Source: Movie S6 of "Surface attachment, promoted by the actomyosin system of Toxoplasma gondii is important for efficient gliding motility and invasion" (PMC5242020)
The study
The authors compare mutants lacking core parts of the parasite's actomyosin system (actin ACT1, myosin MyoA, myosin light chain MLC1) to find out what this system does in gliding, the substrate-dependent movement of the parasite, and in host cell invasion.

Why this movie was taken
It belongs to a set of time-lapse movies of control and mutant tachyzoites on a 2D surface, used to analyse gliding kinetics. It shows an act1 conditional knockout (act1 removed by rapamycin-induced DiCre recombination) on a glass-bottom dish coated with fetal bovine serum. Single panel, FITC channel, shown in grey: the signal is YFP, which is expressed once act1 has been excised, so it marks the knockout parasite and not a particular structure. A tachyzoite is about 7 µm long. One frame per second; the printed clock (min:s) runs from 00:00 to 01:43. The scale bar has no printed length; it is 10 µm in the matching figure, probably the same here.

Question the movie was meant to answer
Does a parasite lacking act1 change position or orientation on the surface, and if so, along what path, how fast and how continuously?

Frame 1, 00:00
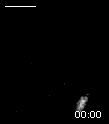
A single extracellular *Toxoplasma* tachyzoite rests on serum-coated glass, and its YFP signal reports that DiCre has excised act1. Excision does not prove that every actin molecule is gone, because protein made earlier may persist until it is diluted or degraded.

In the standard model from other work, MyoA and its light chain MLC1 are anchored in the inner membrane complex beneath the plasma membrane. They drive short actin filaments rearward, and these are coupled to adhesins secreted from apical micronemes. With the adhesins gripping the substrate, the rigid, crescent-shaped cell slides forward without changing shape. Its twisted subpellicular microtubules probably help set the circular and helical paths. On 2D surfaces, normal tachyzoites typically glide at roughly 1–3 µm/s in bouts.

The experiment asks whether any of this survives without act1: no movement, passive drift or pivoting, or directed travel, which would require residual actin or another force source.

At time zero the parasite is compact and elongated, with about 5 µm visible if the bar is 10 µm and one end hidden by the clock. It has kept its polarised form, so its cortical skeleton appears intact. One frame cannot show whether it is firmly attached or moving, or which end is apical.

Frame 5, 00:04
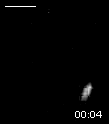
The act1-excised tachyzoite is travelling: it advances about 4 µm in 4 s, roughly 1 µm/s if the bar is 10 µm, so the earlier description of it as resting no longer holds. It moves forward in every second, most in the step to 00:02, and close to its own long axis. Both ends advance together, so the cell is translocating rather than pivoting or stretching. Its axis turns by no more than about 5°, so it holds its heading.

Forward travel at this pace resembles gliding, and the narrower leading end is probably apical. If so, something still pulls adhesins rearward, perhaps MyoA working on leftover actin filaments. An actin-independent force, such as rearward membrane flow from secretion and uptake, is another possibility.

Fluid flow or stage drift could also carry the cell, and the field has no fixed landmark to rule them out. Later stops, restarts or turns would argue against simple drift.

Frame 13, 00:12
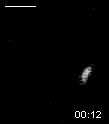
The act1-excised tachyzoite stalls, reorients and then lunges, so its travel is discontinuous. From 00:04 to 00:09 it gains only about 1 µm. Over the first 3 s of that, its axis turns about 40°: the leading end swings by nearly 3 µm while the rear shifts only about 1 µm, which suggests that the rear is the better-held end on the serum coat. The cell then swings back, creeps forward about 1 µm and jumps about 3.5 µm in the single second to 00:12, showing a curved, crescent outline. Rolling about its long axis could account for part of the apparent tilting.

Pausing and pivoting argue against steady flow, and stage drift alone cannot rotate the cell, though an uneven current on a tethered parasite could. A stick-slip mechanism is plausible: force builds against posterior adhesions until they release. Such stepping need not come from missing actin, because normal tachyzoites in helical gliding also advance about one body length per cycle, with the attachment zone shrinking to a spot at the posterior end before the apex attaches again (PMC9839348). The movie identifies neither the adhesions nor the motor.

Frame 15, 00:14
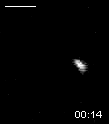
The act1-excised tachyzoite carries its lunge on for another second, then slews to a new heading. Its centre advances about 3 µm by 00:13, with both ends moving. Over the next second the leading end sweeps about 3–4 µm sideways while the rear shifts only about 1 µm. The long axis turns nearly 70° in 2 s, to the opposite side of its earlier tilt.

At 00:13 the cell looks shorter, broader and brighter. Its cortex is fairly rigid, so it probably tipped partly out of the focal plane or rolled, rather than contracted. Forward travel with rolling recalls helical gliding, described in normal tachyzoites, but no complete roll is resolved here.

The swing again fits a rear-held cell with a free front. Two successive fast seconds followed by a pivot support stick-slip, though fluid pushing a loosely attached parasite remains possible, and residual actin cannot be excluded.

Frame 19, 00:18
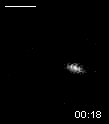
The act1-excised tachyzoite has stopped advancing and is pivoting about its rear, carrying on the turn begun in the previous interval but more slowly. Over 4 s its leading end swings about 3 µm and its axis turns about another 30°, while the rear shifts only about 1 µm. Its centre therefore shifts nearly 2 µm without the whole cell travelling. The turn is uneven: the cell's centre hardly moves from 00:15 to 00:17, then shifts nearly 1 µm in the last second.

In circular gliding both ends would follow the arc, so this looks more like a parasite held mainly at its posterior. Adhesins that are not shed could form such a hold if actin function is impaired, but posterior attachment is not itself a defect: normal tachyzoites end each helical step attached by a posterior spot (PMC9839348). The swing itself needs little force; residual motor activity, relaxation of strained adhesions or weak flow could each supply it. The dimmer, ragged outline probably reflects noise or a change in tilt, because the elongated form persists.

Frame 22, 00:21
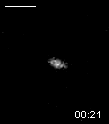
The act1-excised tachyzoite has broken out of its pivot and is translocating again, covering nearly 6 µm in 3 s, about 2 µm/s if the bar is 10 µm. Both ends advance together, close to the long axis, and that axis turns little overall, so whatever held the rear has let go. The run is uneven: roughly 2 µm in the first second, 1 µm in the next and 3 µm in the last.

Average speed is within the range known for normal gliding, so loss of act1 has not simply immobilised this cell. The mid-run slowing could reflect a brief regrip, which keeps stick-slip plausible, with residual actin and MyoA or an actin-independent membrane flow probably supplying force. However, a current could swing a rear-tethered parasite like a weathervane and, once it released, carry it along that same axis. Alignment therefore does not prove self-propulsion. The trailing end now looks narrower, which weakens the earlier guess about which end is apical.

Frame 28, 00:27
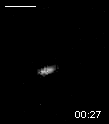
The act1-excised tachyzoite ends its run with an abrupt turn, sits almost still for about 4 s, then lunges again. By 00:22 its long axis has turned about 50° and its centre has moved about 2 µm. The leading end sweeps roughly 3 µm, but the rear also shifts by more than 1 µm, so a fixed posterior tether does not explain this turn. The cell probably slid or rolled as it turned; its brighter front fits a change in tilt or focus.

From 00:22 to 00:26 its centre stays within about 0.5 µm while its axis wobbles modestly, suggesting renewed attachment. In the next second both ends advance about 2 µm, roughly along the axis and with the same end leading.

A steady current should have kept the earlier heading, so this turn weakens the simple weathervane explanation, though changing flow remains possible. Repeated grip and release still fits stick-slip. Despite near-normal bursts, net progress here averages only about 0.7 µm/s, so sustaining movement seems harder for this cell than producing a burst.

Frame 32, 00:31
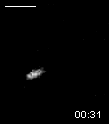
The act1-excised tachyzoite now makes its steadiest run so far. Its centre advances about 4 µm in 4 s, roughly 1 µm/s if the bar is 10 µm, with no full stall, although it slows to about 0.5 µm in the second to 00:30 before regaining about 1.4 µm in the next. The same end leads. During the slower second the front gains about 1 µm and the rear less than half that; otherwise both ends move forward together. The axis levels by about 10°, then turns back by about 20°, mostly in the last second, and the path bends roughly with it.

Sustained travel tempers my earlier view that this cell manages mainly bursts. Strict stick-slip also explains this stretch less well: adhesions are probably releasing about as fast as they form. Residual actin with MyoA, or rearward membrane flow, could supply the pull. A heading that follows the body axis favours gliding, but smooth motion is also what gentle drift would give, and with no fixed landmark it remains possible.

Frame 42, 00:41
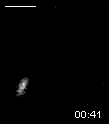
The act1-excised tachyzoite falls back from steady travel into pivot, stall and lunge. By 00:33 its leading end has swung about 2 µm while the rear barely moves, turning the axis by roughly 20°. The cell then holds that orientation and advances only about 1 µm up to 00:39, most of it between 00:36 and 00:38. In the final 2 s the whole cell moves about 4 µm, roughly 2 µm/s if the bar is 10 µm, initially in line with the held axis and with the same end leading; the axis finishes about 20° further round.

The balanced adhesion turnover I inferred from the previous run was therefore temporary at best. Posterior grip that builds up and then fails again fits, with residual actin and MyoA or rearward membrane flow as possible forces. A constant current explains the long pause poorly unless the parasite was tethered, so a passive release remains possible. Net progress averages only about 0.6 µm/s, because pauses dominate the interval.

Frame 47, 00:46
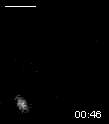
The act1-excised tachyzoite pauses for about a second, then makes a continuous curved run. Its centre barely moves up to 00:42, then advances in every following second and covers about 6 µm by 00:46. That is roughly 1.5 µm/s while moving, if the bar is 10 µm, with the fastest step (about 2 µm) to 00:44. The same end appears to lead. The long axis turns nearly 60°, about half of it in that fast second, and the heading changes the same way.

Both ends now travel, and during the sharpest turn the rear swings about 3 µm, farther than the front. A posterior tether therefore cannot explain this turn. Rear adhesions had probably let go while the front kept its grip or pull.

A path that bends with the body resembles circular gliding, which would need residual actin with MyoA or another force such as rearward membrane flow. A loosened cell turned by uneven current remains possible.

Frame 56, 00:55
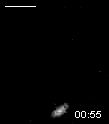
The act1-excised tachyzoite makes its longest run so far, a smooth arc of about 14 µm in 9 s that strongly resembles circular gliding. It advances about 3.5 µm by 00:48, stalls until 00:50, then resumes and speeds up to roughly 2–3.5 µm/s after 00:52, fastest in the second to 00:54 (if the bar is 10 µm), with the same end leading. Its long axis turns about 90° in one sense, and the heading follows it.

Turning stops whenever travel stops: during the stall both position and orientation hold. The curve is therefore probably set by how the cell's twisted cortex meets the substrate as it advances, unlike the earlier pivots. In other work, normal tachyzoites circle counterclockwise, the sense seen here if the image is not mirrored.

Drift or a current now explains the path less well, though a local swirl is not excluded. The force remains unidentified: residual actin with MyoA, or rearward membrane flow. The stall still suggests intermittent adhesion release.

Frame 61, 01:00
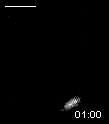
The act1-excised tachyzoite is losing momentum: its circular run breaks up into shorter, weaker advances along a nearly straight path. It moves about 2 µm by 00:56 and almost stalls, then gains another 1.5 µm or so by 00:58 and slows to about 0.6 and then 0.2 µm per second. The total is about 4.5 µm in 5 s (if the bar is 10 µm), with the same end leading and the heading close to the body axis.

At the previous curvature this distance should have turned the axis by about 30°. Instead, the axis wavers by only about 10° with no lasting turn, so body shape alone does not fix the curve as I suggested. Which part of the twisted cortex grips the serum coat probably matters too.

The slowing with orientation held does not say what has changed. Adhesions may be building up faster than they are cleared, propulsion may be failing because too few adhesions engage, or a current may be slackening. Fewer beads bind the surface when actin is disrupted (PMC6611640), so actin loss need not mean excess grip. A faint YFP spot behind the rear at 01:00 could be a trailing tether, but a single noisy frame cannot establish that.

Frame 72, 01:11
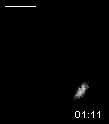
The act1-excised tachyzoite sinks into a near-stall with a slow pivot, then breaks free and travels again. Its axis first dips about 20° by 01:02 as the centre shifts about 1 µm. Its leading end then swings back about 2.5 µm by 01:07, turning the axis some 35° while the rear stays within roughly 1 µm. The centre gains under 1 µm from 01:04 to 01:09. In the last 2 s both ends advance about 2.5 µm (if the bar is 10 µm) along the body axis, with the same end leading.

Turning without travel shows that the turn-travel coupling seen in the circular run is not general; here rear grip probably converts force into rotation. A narrow posterior extension at 01:02 and 01:06, less evident by 01:11, modestly supports a tether, though noise could mimic it. Slow adhesion clearance fits. Residual actin with MyoA, membrane flow, or a current pulling on a tethered cell could all supply the force. Net progress is only about 0.45 µm/s.

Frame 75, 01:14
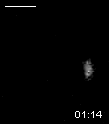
The act1-excised tachyzoite turns its escape from the stall into a fast, curved run, so something keeps propelling it after the rear lets go. It covers about 7.5 µm in 3 s and speeds up each second, from roughly 2 to more than 3 µm/s (if the bar is 10 µm), with the same end leading. Both ends advance throughout, as expected if the posterior grip has released.

Recoil of strained adhesions should fade within a short distance, yet this cell accelerates over about a body length. Adhesion release in the stick-slip idea therefore probably permits the run rather than powering it. Residual actin with MyoA, or rearward membrane flow, could supply the force; a strengthening current cannot be excluded.

The axis turns some 40° and the heading follows, in the same sense and with roughly the curvature of the earlier circular run. That supports a path set by the twisted cortex when the cell travels freely. The dimmer, broader outline at 01:14 probably reflects tilt or motion blur.

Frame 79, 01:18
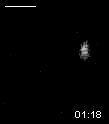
The act1-excised tachyzoite brakes from more than 3 µm/s to a halt within a second, then builds up another run. Its centre holds still to 01:15, creeps about 0.6 µm by 01:16, then moves roughly 2 and 3 µm in the last two seconds (if the bar is 10 µm), with both ends advancing and the same end leading.

A cell this small has essentially no inertia, so it stops as soon as grip outweighs force, and its gradual speeding up means that force is rising or adhesive drag is falling. Adhesions giving way one after another under a steady pull would also produce acceleration, so the earlier run did not require growing propulsion. Residual actin with MyoA, membrane flow or a current could each supply that pull.

The long axis keeps nearly the same orientation through the halt and the run, where the previous curvature would have turned it by about 30°. This weakens my view that free travel curves by default; the contact between cortex and substrate probably varies.

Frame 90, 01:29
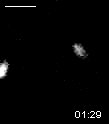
The act1-excised tachyzoite stops travelling and pivots slowly about its rear, then sits still, so grip again outweighs whatever moves it. Its centre advances about 1 µm by 01:20, then shifts less than 1 µm in 9 s (if the bar is 10 µm). What was probably the leading end sweeps about 3 µm while the rear stays within roughly 1 µm. The axis turns some 40°, almost all by 01:25, in the same sense as the earlier circular run. A weak front pull against rear adhesions, or a current swinging a tethered cell, could produce this.

By 01:29 a second, brighter YFP-positive object, probably another act1-excised parasite, has come partly into the field. It was absent at 01:27 and showed only a faint sliver at the edge at 01:28, so its front advanced about 3 µm inward in the last second. With the first cell stationary, stage drift cannot explain its arrival. It may be gliding, or floating in a current that the first parasite resists by adhesion; its next path should help distinguish these.

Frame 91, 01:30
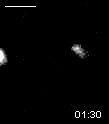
The first act1-excised tachyzoite remains held on the serum coat while the second YFP-positive cell sweeps past at the field's edge. The first cell's centre moves no more than about 0.3 µm and its axis changes by 10° at most, little more than noise. The visible part of the second cell shifts about 4 µm in this second (if the bar is 10 µm), and its exposed outline changes slope, so it is probably turning as it travels.

Having come inward by 01:29, the second cell now runs roughly along the edge and slightly back out. Such a bend could be circular gliding, powered by residual actin with MyoA or by rearward membrane flow. Because most of the cell may lie out of view, though, a pivot or roll could inflate the apparent speed. A local current is not excluded, but one this fast would have to leave the first parasite unmoved, which requires firm attachment or flow confined to the second cell's surroundings.

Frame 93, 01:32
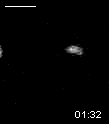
The first act1-excised tachyzoite breaks its hold of about 10 s and advances while turning. Its centre shifts just over 1 µm, about 1 µm in the first second and only about 0.3 µm in the next (if the bar is 10 µm). The end facing the second parasite leads by about 2 µm, and the opposite end moves about 1.2 µm. The axis turns some 30°, nearly all in the first second and in the same sense as the circular run. Because both ends move, this is more than a pivot on a fixed posterior tether: grip has at least partly yielded, though only briefly.

The second parasite meanwhile withdraws across the field's edge, leaving only a sliver visible. Both cells shift the same way, which revives a shared current or stage drift. However, the first moves mostly in the first second and the second withdraws mostly in the next, and drift cannot rotate a cell. Independent gliding, by residual actin with MyoA or by membrane flow, therefore fits somewhat better, though uneven flow remains possible.

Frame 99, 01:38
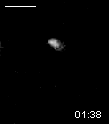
The first act1-excised tachyzoite repeats its hold-and-release cycle: its brief advance ended in another stall, and it has now escaped in a fast run. Its centre stays within about 0.5 µm until 01:35, creeps about 0.5 µm by 01:36, then covers about 6.5 µm in 2 s, more than 3 µm/s (if the bar is 10 µm). Both ends advance, with the end facing the second parasite leading, roughly along the axis.

A faint YFP trace of the second parasite persists at the field's edge throughout. Drift or a shared current matching this run would have carried it out of view, so independent movement now fits better, although a local current or an anchored second cell is possible. Residual actin with MyoA, or rearward membrane flow, remains the candidate force.

The axis turns about 20° during the run, opposite to the circular run, further weakening a fixed default curve. The brighter front and dimmer rear probably reflect tilt or rolling.

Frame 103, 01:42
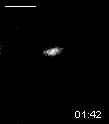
The act1-excised tachyzoite ends its fast run almost at once and converts it into a rear-held pivot. By 01:40 its leading end has swept about 3.5 µm sideways while the rear shifts less than 1 µm or so (if the bar is 10 µm). The axis turns roughly 50° in 2 s, reversing the turn of the preceding run and returning to the sense of the circular one. The cell then almost stops until 01:41 and slips up to 1 µm by 01:42, mostly sideways, with little further turning.

Rear adhesions have probably re-formed or held on, so the remaining pull swings the free front instead of advancing the cell. The sideways slip is not gliding along the axis; rolling, loose attachment or slight drift would explain it better. The second parasite's trace persists at the field's edge, too clipped to test drift.

Overall, this parasite moves at near-normal speed in bursts broken by holds. Impaired adhesion turnover, too few productive adhesions or the step-like cycle of normal helical gliding could each give that pattern, and the movie cannot separate residual actin with MyoA from an actin-independent force.

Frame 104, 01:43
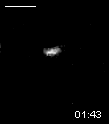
The act1-excised tachyzoite ends the recording held in place. Over this last second its centre shifts only about 0.2 µm (if the bar is 10 µm) and its axis changes by no more than a few degrees, both within frame-to-frame noise. The sideways slip seen up to 01:42 has not continued, so it was not steady drift, and adhesion to the serum coat probably again outweighs any propulsive force. The thin point at the probable rear at 01:42 has broken into faint specks, so it gives little support for a posterior tether.

One second of stillness cannot show whether the motor has stopped or is still pulling against grip, since earlier stalls lasted up to about 10 s and then released. The movie therefore answers its question for this cell: it changes position and orientation repeatedly, on straight and curved paths and in bursts near normal gliding speed, but discontinuously. Whether residual actin or another force drives those bursts remains open.

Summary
In the standard model, MyoA and MLC1 beneath the plasma membrane pull actin-coupled adhesins rearward, and the rigid tachyzoite slides forward. This YFP-positive parasite has excised act1, yet it travels roughly 90–100 µm in 103 s (if the bar is 10 µm) and ends about 19 µm from its start. It advances from the outset, then alternates stalls and pivots (00:04–00:18) with runs (00:18–00:21). A steadier run follows (00:27–00:31). Its longest is a curved run with one stall (00:46–00:55), which brings it back within about 8 µm of its start. Later bursts exceed 3 µm/s (01:11–01:14, 01:16–01:18, 01:36–01:38), with a hold of about 10 s between them (01:20–01:30), and it finishes held (01:43). During several stalls the front swings while the rear moves little, so the rear is probably the better-held end; nothing in the movie reports adhesion turnover. Residual actin with MyoA, or an actin-independent force such as rearward membrane flow, could drive the runs. In other work, some act1 knockouts still left gliding trails 96 h after excision, when actin was undetectable in the knockout cells (PMC3954763), and surface beads still moved rearward after actin was disrupted (PMC6611640).

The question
Yes: this act1-excised parasite changes both position and orientation. Comparing 00:00, 00:21, 00:55, 01:29 and 01:43 shows it relocated and turned each time. Its path mixes nearly straight stretches, arcs (00:46–00:55, 01:11–01:14) and pivots (00:14–00:18, 01:38–01:40). It averages about 0.9 µm/s, with bursts of 2–3.5 µm/s (if the bar is 10 µm), and it is clearly discontinuous: in about two-fifths of the seconds it moves less than 0.5 µm. Two control tachyzoites filmed in the same way average nearly the same speed and also slow and jump, with about a quarter of their seconds that slow. The movie answers clearly for path and continuity, and for speed subject to the bar. It answers only partly whether this is active gliding. The same end leads in every fast second, nearly always along the body axis, while the cell turns through more than a full circle; this and the second parasite's separate motion argue against passive drift, but local flow is not fully excluded. One cell cannot show how typical this is or what drives it.

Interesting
1. The rear often anchors while the front swings (00:14–00:18, 01:38–01:40). Slower clearance of posterior adhesins after actin loss is one guess. However, normal helical gliding also ends each step on a posterior attachment spot (PMC9839348), and fewer beads bind when actin is disrupted (PMC6611640), so weak front attachment is equally possible. Moderately sure of the pivots, unsure of the cause. Traction-force or reflection-interference imaging, with act1-positive controls on the same coat, would test it.

2. Curvature varies within one cell: two runs turn in the same sense with similar curvature, others are nearly straight (00:55–01:00, 01:16–01:18), and one bends the opposite way (01:36–01:38). Another act1 knockout in this set circles for nearly a minute with hardly a pause, so the stop-and-go pattern is not a fixed result of losing act1. Which part of the twisted cortex touches the substrate may set the path, perhaps with helical rolls unresolved here. Fairly sure of the variation, unsure of the cause. Fast 3D imaging with an apical marker would also settle which end leads.

3. The second parasite (01:29) is much brighter and moves while the first is held. It may have excised act1 earlier and so carry less leftover actin, or simply lie nearer focus or express more YFP. Low confidence. Tracking many cells, then measuring actin in each at increasing times after rapamycin, would test whether motility follows residual actin.

